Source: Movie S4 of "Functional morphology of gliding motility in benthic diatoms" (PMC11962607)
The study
Diatoms are single-celled algae with a rigid silica wall and no appendages, yet many can move on surfaces using the raphe, a slit in the cell wall. The authors film and track single cells of five biofilm-forming species and compare their movement with their body and raphe shape.

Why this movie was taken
It is the sample recording for one of the five species, Pleurosigma sp. (strain RCC 6814), the largest of the set, with a sigmoid outline. Cells were grown into an early biofilm in chamber slides and filmed without added stimulus on an inverted light microscope under white LED light, at 1 frame per second for about 10 min; playback is 50 times faster. The movie opens with a title card showing a still image of one cell. In the later footage cells appear bright on a dark background, with a clock in seconds. Coloured lines are drawn over some cells; they are probably tracked paths, but the caption does not explain them or their colours. No fluorescent marker is mentioned for this movie, and no scale bar is seen in the two frames checked.

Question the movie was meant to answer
How do individual Pleurosigma cells move on a flat surface over about 10 min without added stimulus?

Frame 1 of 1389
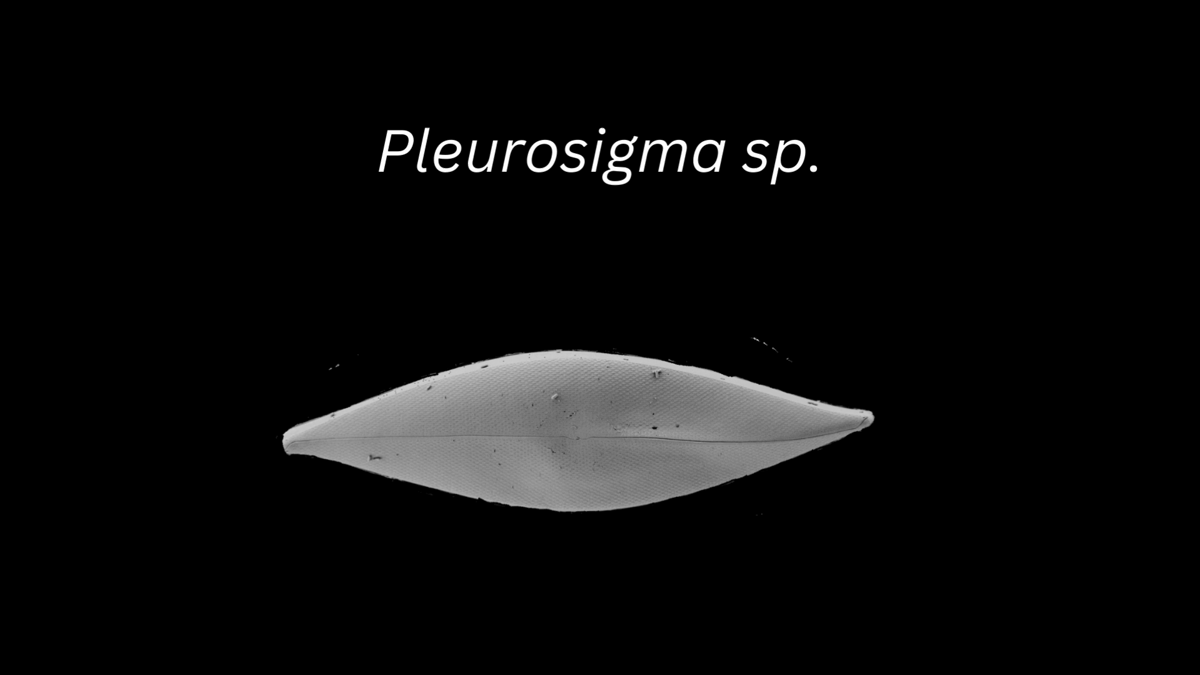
A Pleurosigma cell lives inside a rigid silica wall, so it can neither crawl by changing shape nor swim with flagella; its route to movement is the raphe, the fine slit running tip to tip along this valve. The slit is interrupted at mid-cell by the central nodule, giving two raphe branches, and it bends gently in opposite senses toward the two tapered poles, following the sigmoid outline. The regular lattice over the rest of the valve is rows of areolae, the pores through which the wall exchanges material with the water.

In other raphid diatoms, the cell secretes adhesive mucilage strands through the raphe, and actin bundles lying beneath it, probably with myosin motors, are thought to pull on them. Strands stuck to the surface then drive the cell the opposite way, and reversing the force reverses the glide. A curved raphe could therefore bend the path, which is one link between form and movement the study can test by tracking unstimulated cells for about 10 min.

For now nothing is moving: this is a still of one valve, probably a scanning electron micrograph of a dried or cleaned cell. It shows the track but not the motor, the mucilage or any behaviour.

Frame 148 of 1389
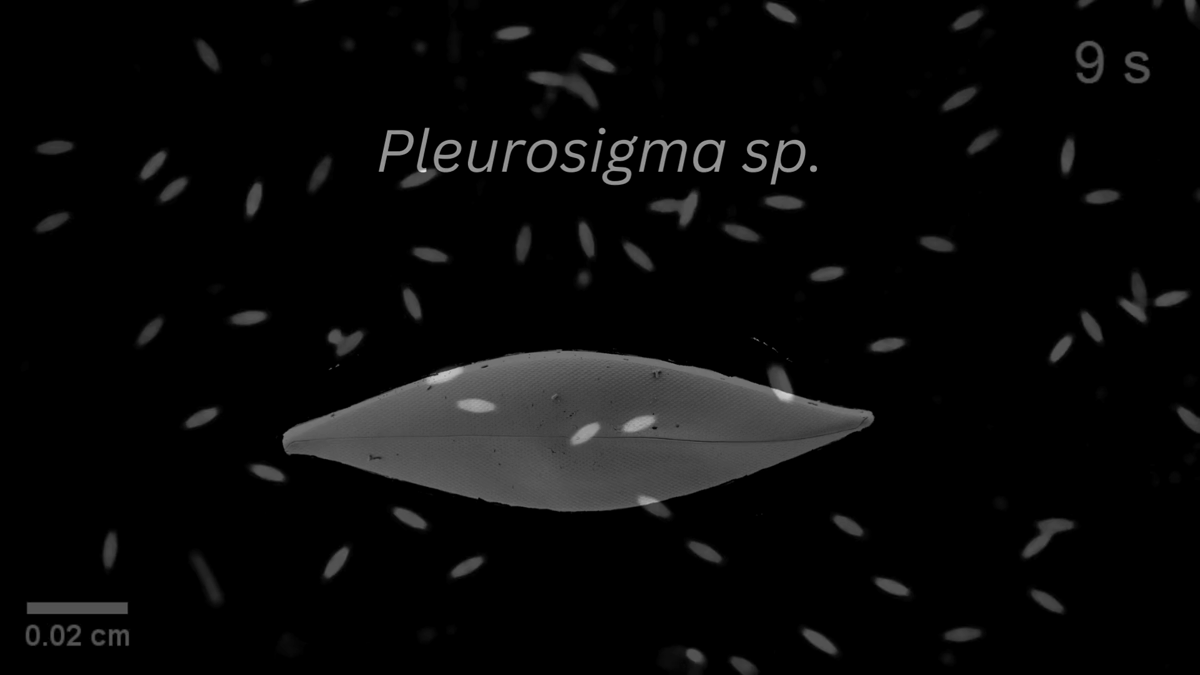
The living population now comes into view: several dozen Pleurosigma cells spread as single cells over the surface, as expected of an early biofilm that has not closed into a mat. Most show the broad, lens-shaped valve outline, so they are probably lying flat with one raphe against the surface, the position in which secreted strands could grip it and pull. Against the 0.02 cm bar each cell is roughly 70–80 µm long, and its neighbours are often only one or two body lengths away, so a gliding cell should meet others often. A few pairs already touch or overlap, which could be collisions or chance contact.

The long axes point in all directions, with no obvious shared heading, consistent with no directing stimulus. The large valve is the fading title image, not a giant cell beneath them. The clock reads 9 s, but this single view of the live cells cannot yet show who is gliding.

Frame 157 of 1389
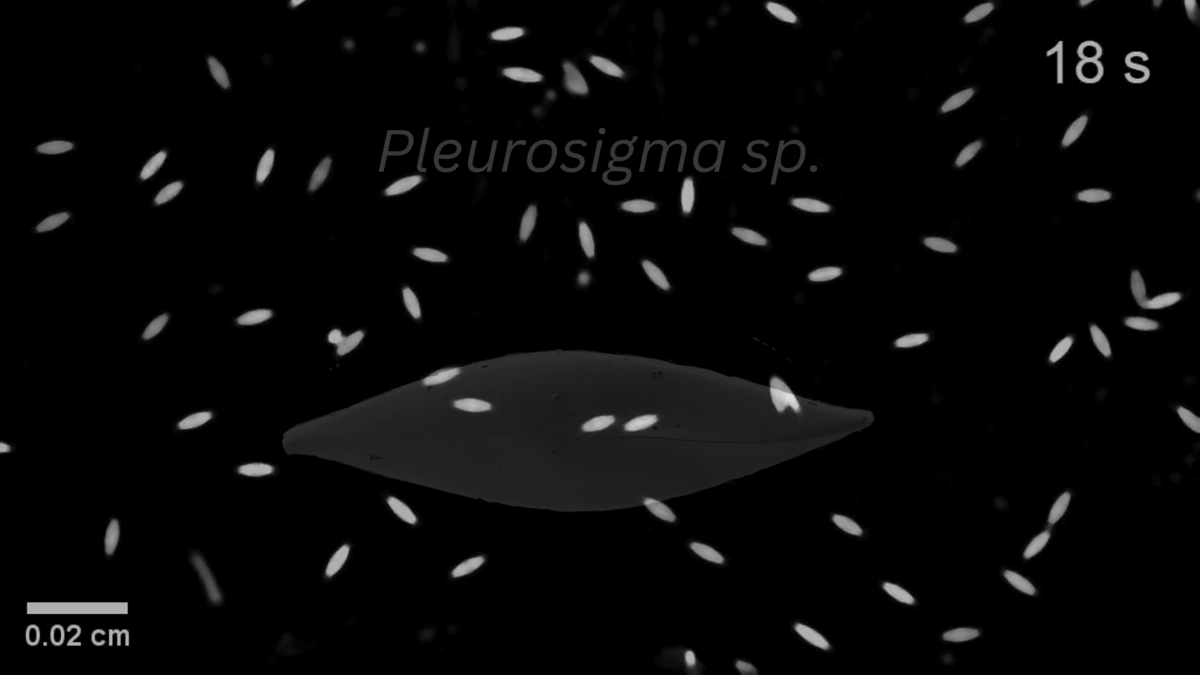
Gliding is now visible, and each cell runs its own motor. Over 9 s several cells advance roughly 50 µm, about two-thirds of a body length (5–6 µm/s), mostly along their long axes, as expected if force is applied along the raphe. Neighbours head in different directions while others stay almost in place, which argues against water flow or stage drift. The still cells may be paused, poorly gripped or pulling in opposition; the frames cannot say which.

Paths also bend: one cell below the centre swings toward the axis of a stationary neighbour as it closes on it, probably because traction along the curved raphe or uneven grip turns the body.

Contacts are not necessarily lasting. A touching pair in the upper middle separates within a few seconds, one cell gliding away while the other turns upright. At lower right, a cell pivots steeply while staying beside its partner, perhaps held near one pole by mucilage. No clear reversal is seen yet.

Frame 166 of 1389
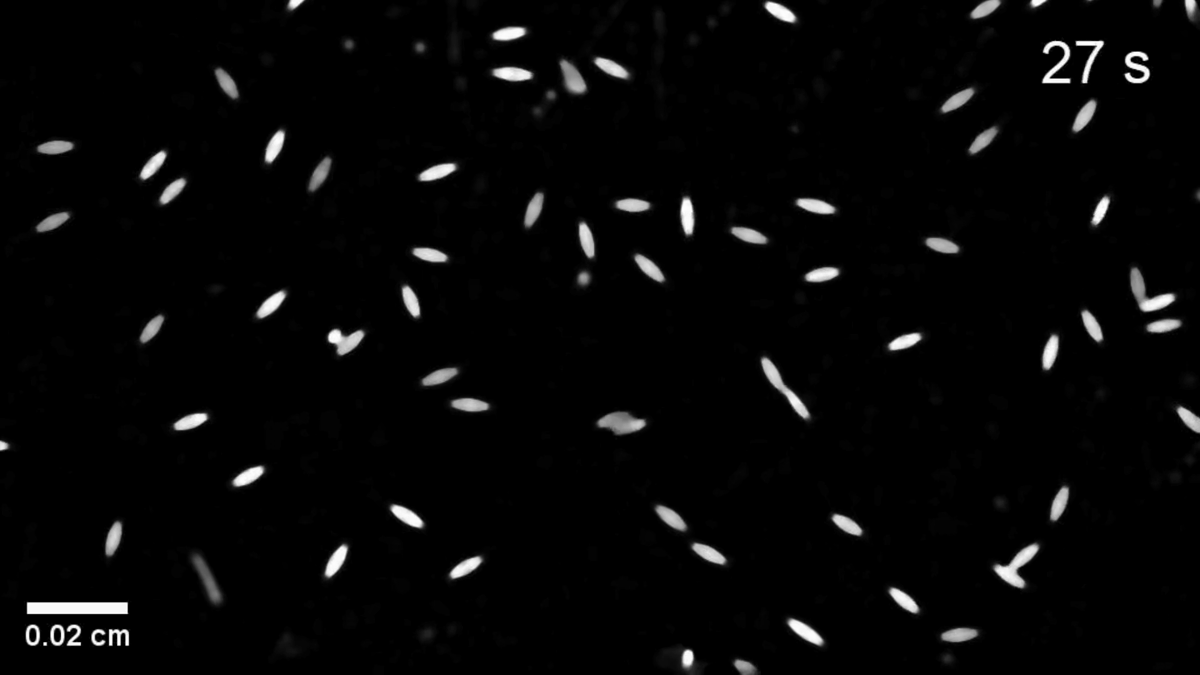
Cells now meet, climb onto or slip past one another, and part again, and contact does not visibly stall their motors. In the central pair, the left cell closes on its nearly stationary neighbour at about 4 µm/s until the two outlines merge and dim. That probably means one is riding over the other and tilting out of focus, its raphe strands perhaps gripping the neighbour's valve. To the right of that pair, two overlapped cells slide out to lie end to end. At lower right, a cell leaves one neighbour's tip and runs into another, so partners change within seconds.

Steering varies too. A free cell near the right edge swings about 65° in 9 s while one pole stays almost in place, suggesting local mucilage anchorage with traction nearer the other end. By contrast, an upper-left-centre cell glides about 70 µm (8 µm/s), roughly along its axis. Many others barely move. No clear reversal is seen.

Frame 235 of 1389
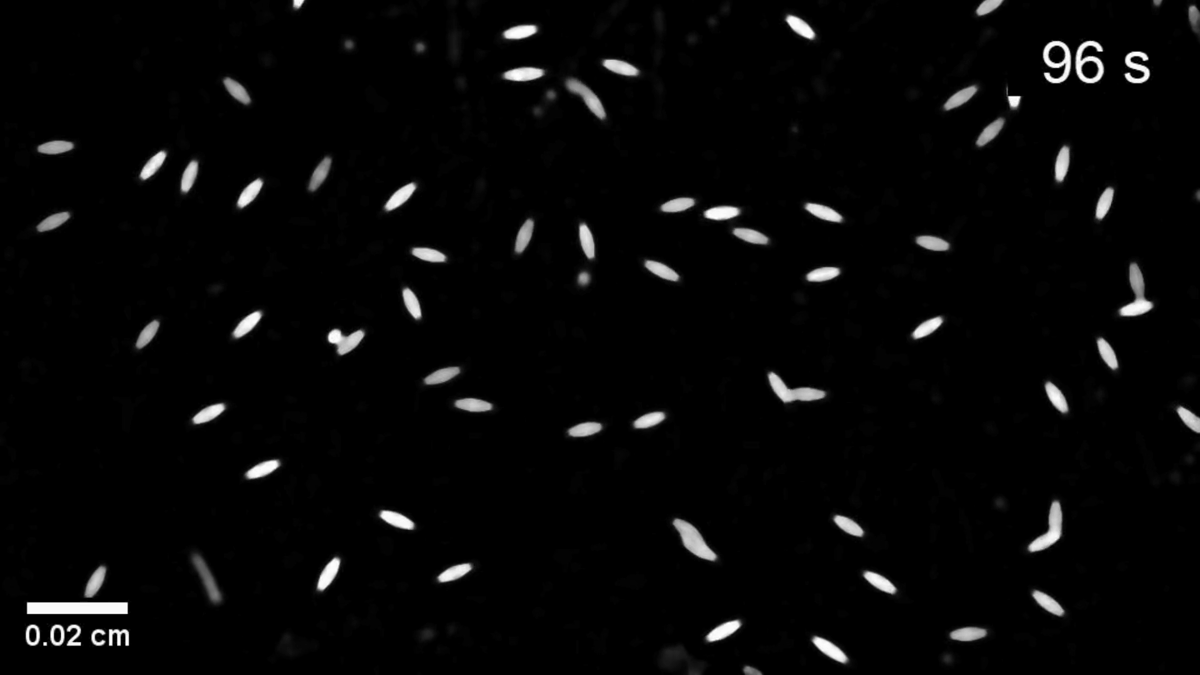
The cells now reverse, the behaviour missing until here. The clearest case is a free cell just right of upper centre: it backs up about one body length by 39 s, advances again by 63 s, retreats by 84 s and returns by 96 s, without turning around. Between short pauses at the turning points its strokes run at roughly 6–9 µm/s. It touches no neighbour in the sampled views, so collision is not needed. The motor pulling on its raphe strands probably switches direction, or an opposing set takes over. Such shuttling explains why many cells have moved actively yet ended close to where they began.

Reversals also drive repeated contacts. The merged central pair parts by 51 s, meets again near 72 s and parts once more. Turning remains separate from shuttling: one nearby cell stays roughly upright until 63 s, swings nearly crosswise by 72 s, then glides off.

My earlier view that contact does not stall cells needs limiting: a lower-centre pair overlaps by 39 s and stays joined, almost in place, perhaps held by mucilage.

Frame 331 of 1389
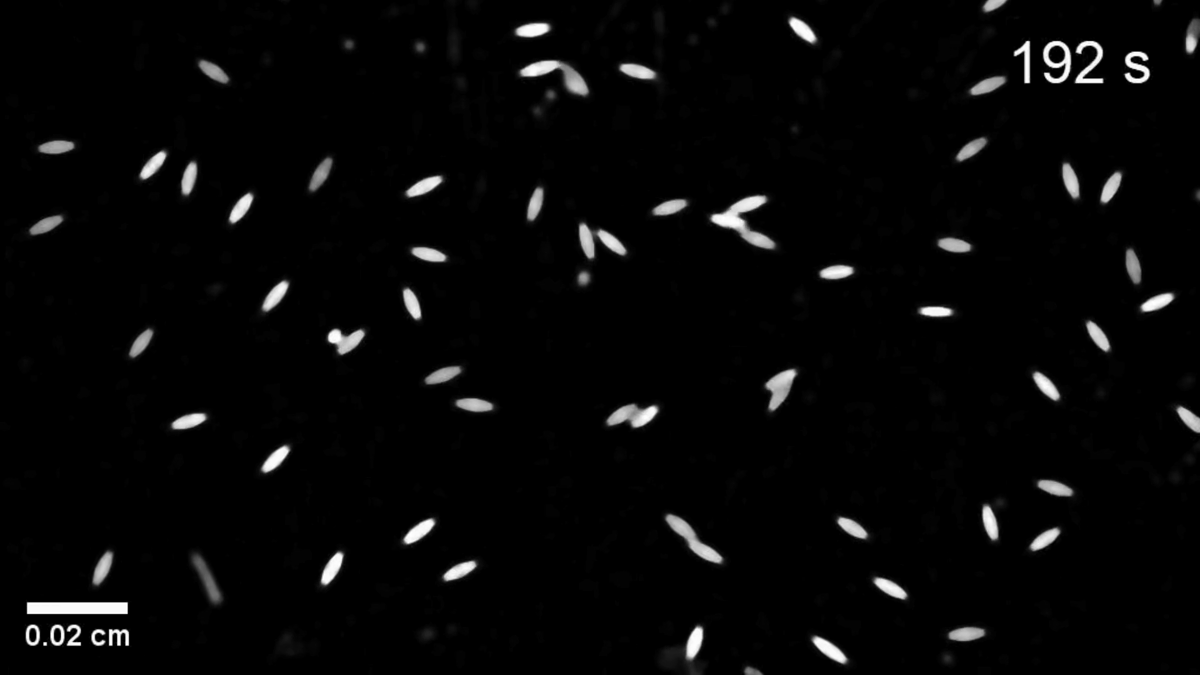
The cells keep running a local back-and-forth regime, and most are still within about a body length of where they were 96 s ago. At 4–6 µm/s, continuous one-way gliding would have carried them some 400–600 µm, so reversals and pauses probably cancel most travel.

Adhesion between cells looks pliable. The lower-centre pair slides from full overlap to nearly end to end by 129 s and stays joined, so "held in place" was too rigid. Just above and to the right, another pair stays in contact while its angle opens, straightens by 177 s and folds again, probably because both motors pull around a shared mucilage contact. Elsewhere contact is brief: near the centre one cell meets its right neighbour, backs to the left one by 177 s, then touches two on its right at 192 s.

One right-of-centre cell swings about 80° between 177 and 192 s, its outline narrowed. It has perhaps rolled toward its edge, loosening the raphe's grip so it can pivot.

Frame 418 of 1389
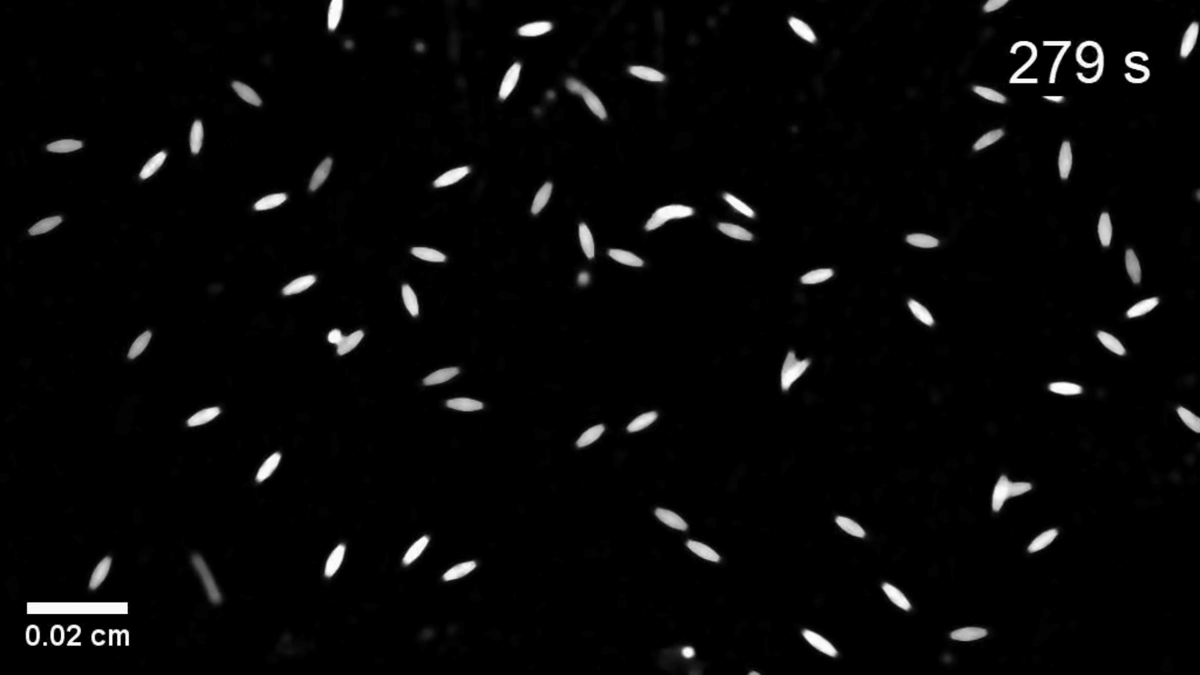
The cells are still reversing, and now some shuttle over nearly the same stretch. The clearest case, beside a stationary upright neighbour left of the central group, moves about 100 µm (1.3 body lengths) away by 222 s, returns by 237 s, leaves again by 264 s and is back at 279 s, a cycle of about 40 s. Recurrent switching of the raphe motor would explain this. In the central group, the middle cell likewise alternates between its right- and left-hand partners, so contacts are re-formed without lasting attachment.

The lower-centre pair, together since about 39 s, has a gap between its tips by 264 s, so its bond was long-lived but reversible. The folding pair above keeps opening and closing, while a new pair joins at lower right by 264 s.

Near the bottom edge, a cell shrinks within about 12 s to a bright round spot by 249 s, without leaving the field. It has probably tipped up onto one pole, as it seems to have done briefly near 155 s, which would take its raphe off the surface except near that end.

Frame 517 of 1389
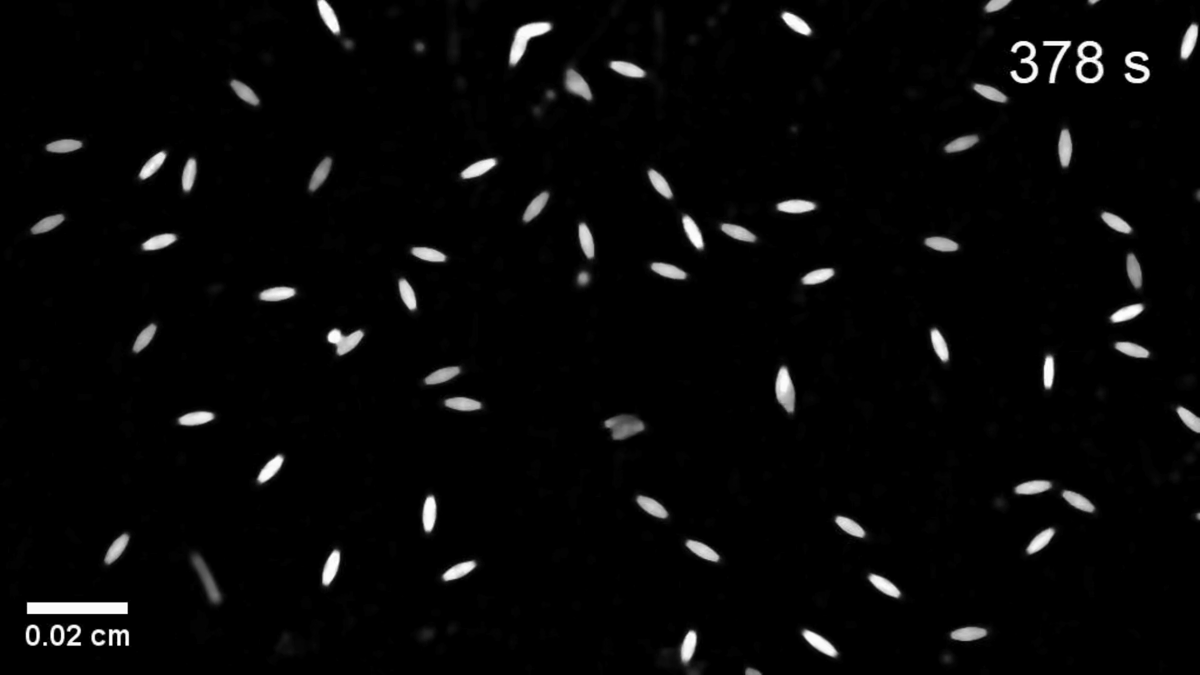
The cells keep breaking and remaking contacts, often with the same partner. The central pair, apart at 279 s, rejoins by 297 s, lies side by side for a while and ends heavily overlapped and dim, perhaps because reversals bring the two back together and residual mucilage helps them stick. The lower-centre pair, by contrast, stays apart and its gap widens, so a bond that lasted minutes has simply been given up. The folding pair right of centre nearly straightens by 333 s, then closes by 345 s into almost one outline, so one cell probably slides along the other. A bent pair in the upper central group opens and folds for over 80 s, then its cells separate by 378 s.

The cell near the stationary upright neighbour still shuttles, coming back about every 40 s over nearly the same 95–100 µm. Meanwhile several left-side cells hardly move, and whether they are inactive or just poorly gripped is unclear.

The round spot at the bottom edge elongates into a full cell by about 291 s and leaves no particle behind, supporting the view that this cell had tipped onto one pole. Tipping was therefore reversible, with a return to the lying position.

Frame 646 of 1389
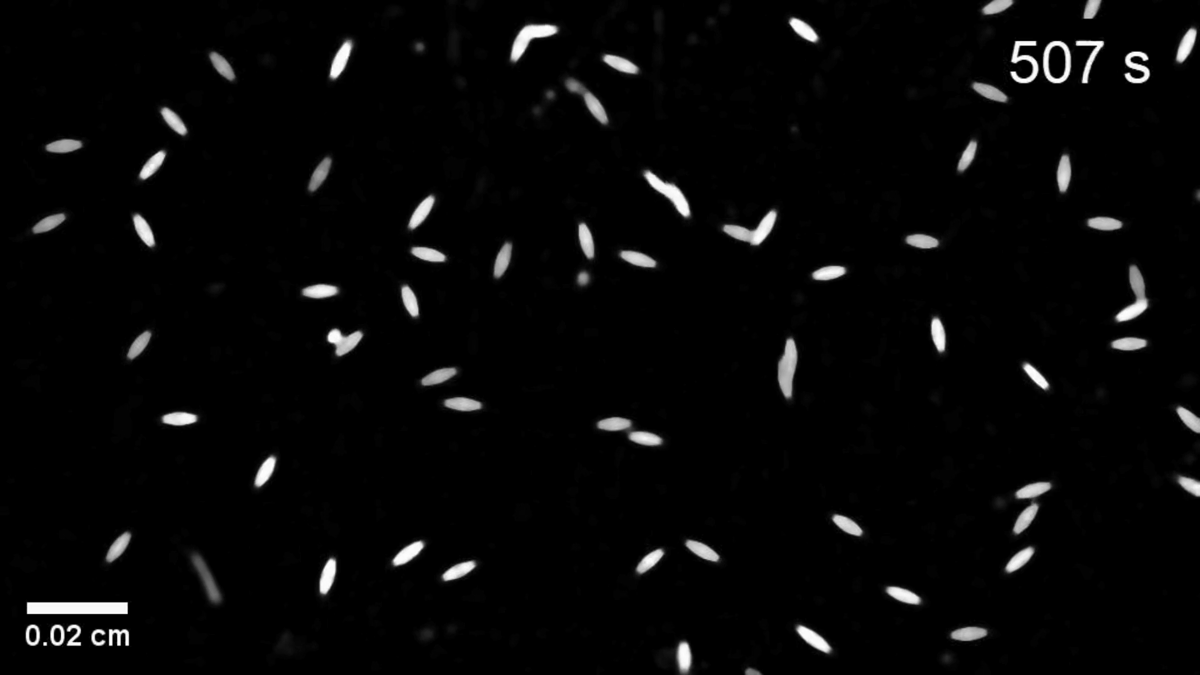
The cells combine shuttling with a turn that builds up. The cell right of the upper central group reaches the same nearly still neighbour at 399, 441 and 486 s and backs away about 1.5 body lengths in between, while its axis rotates about 60° in one sense. Exact retracing of a curved path would cancel each turn, so its forward and reverse strokes probably differ. The S-shaped raphe could do this if whichever pole leads bends the path the same way. A left-side cell turns oppositely, though, so uneven grip may matter too.

Encounters also redirect cells. The lower-centre pair, apart since 264 s, meets again by about 402 s: one cell slides onto its nearly still partner, the two fold into a V, and it has left by 486 s with its axis turned by roughly a right angle, perhaps swung around a mucilage contact. A lower-right pair does much the same.

The folding pair extends end to end, parts by 465 s, then overlaps again. The central pair slides from overlap to touching tips, so these bonds remain reversible.

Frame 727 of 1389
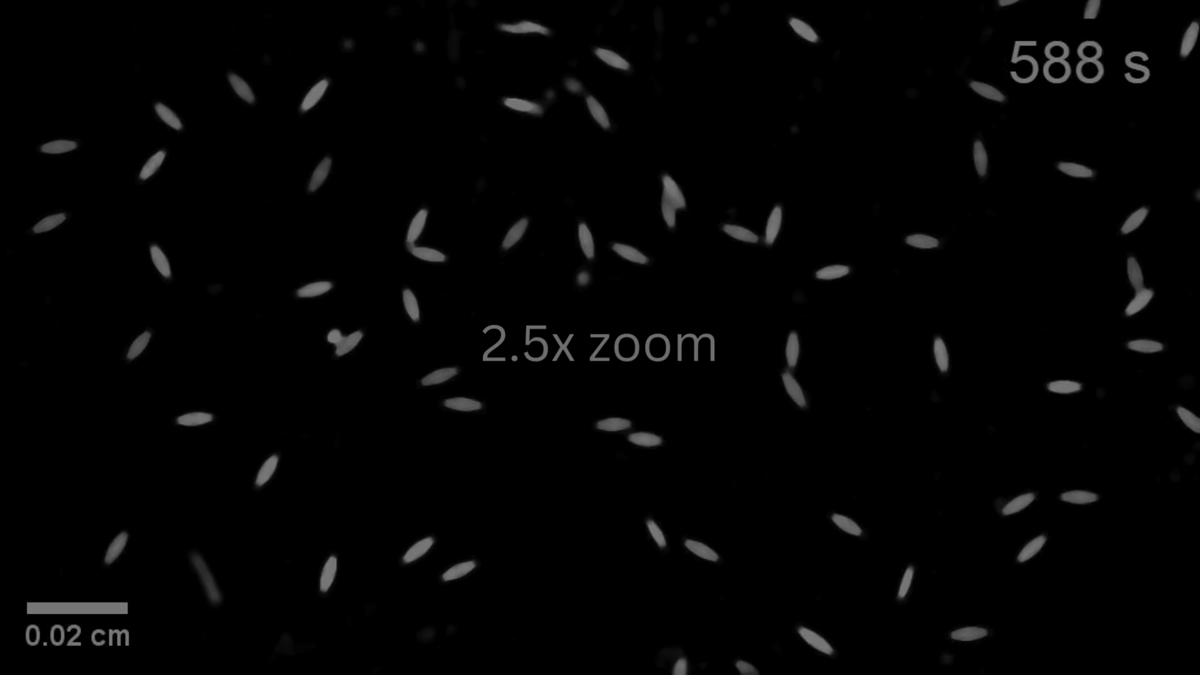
The cells keep shuttling to the end of this population view at 588 s, without spreading out or gathering into a mat. The cell beside the stationary upright neighbour still covers nearly the same 95–100 µm: far at 519 s, close at 549 s, far again at 573 s, then returning. Its motor probably still switches direction with sustained drive; the overall dimming is only a fade-out.

Paired cells show that contact can cycle too. The central pair slides from touching tips into full overlap by 549 s, then regains almost its starting arrangement by 588 s, so each stroke is nearly undone. The folding pair, parted by 534 s, meets at an angle, overlaps by 573 s and extends again. Another pair above stays together, opening and closing. The lower-centre cells stay apart, and one swings steeply near 565 s.

Turning can be abrupt: three more cells, near the top, upper right and lower right, swing about 75–90° between 573 and 588 s with little displacement, probably pivoting about local mucilage grips. Activity differs widely: of 56 cells followed through most of the view, about two-fifths hardly ever moved, while about a third were gliding more than half the time.

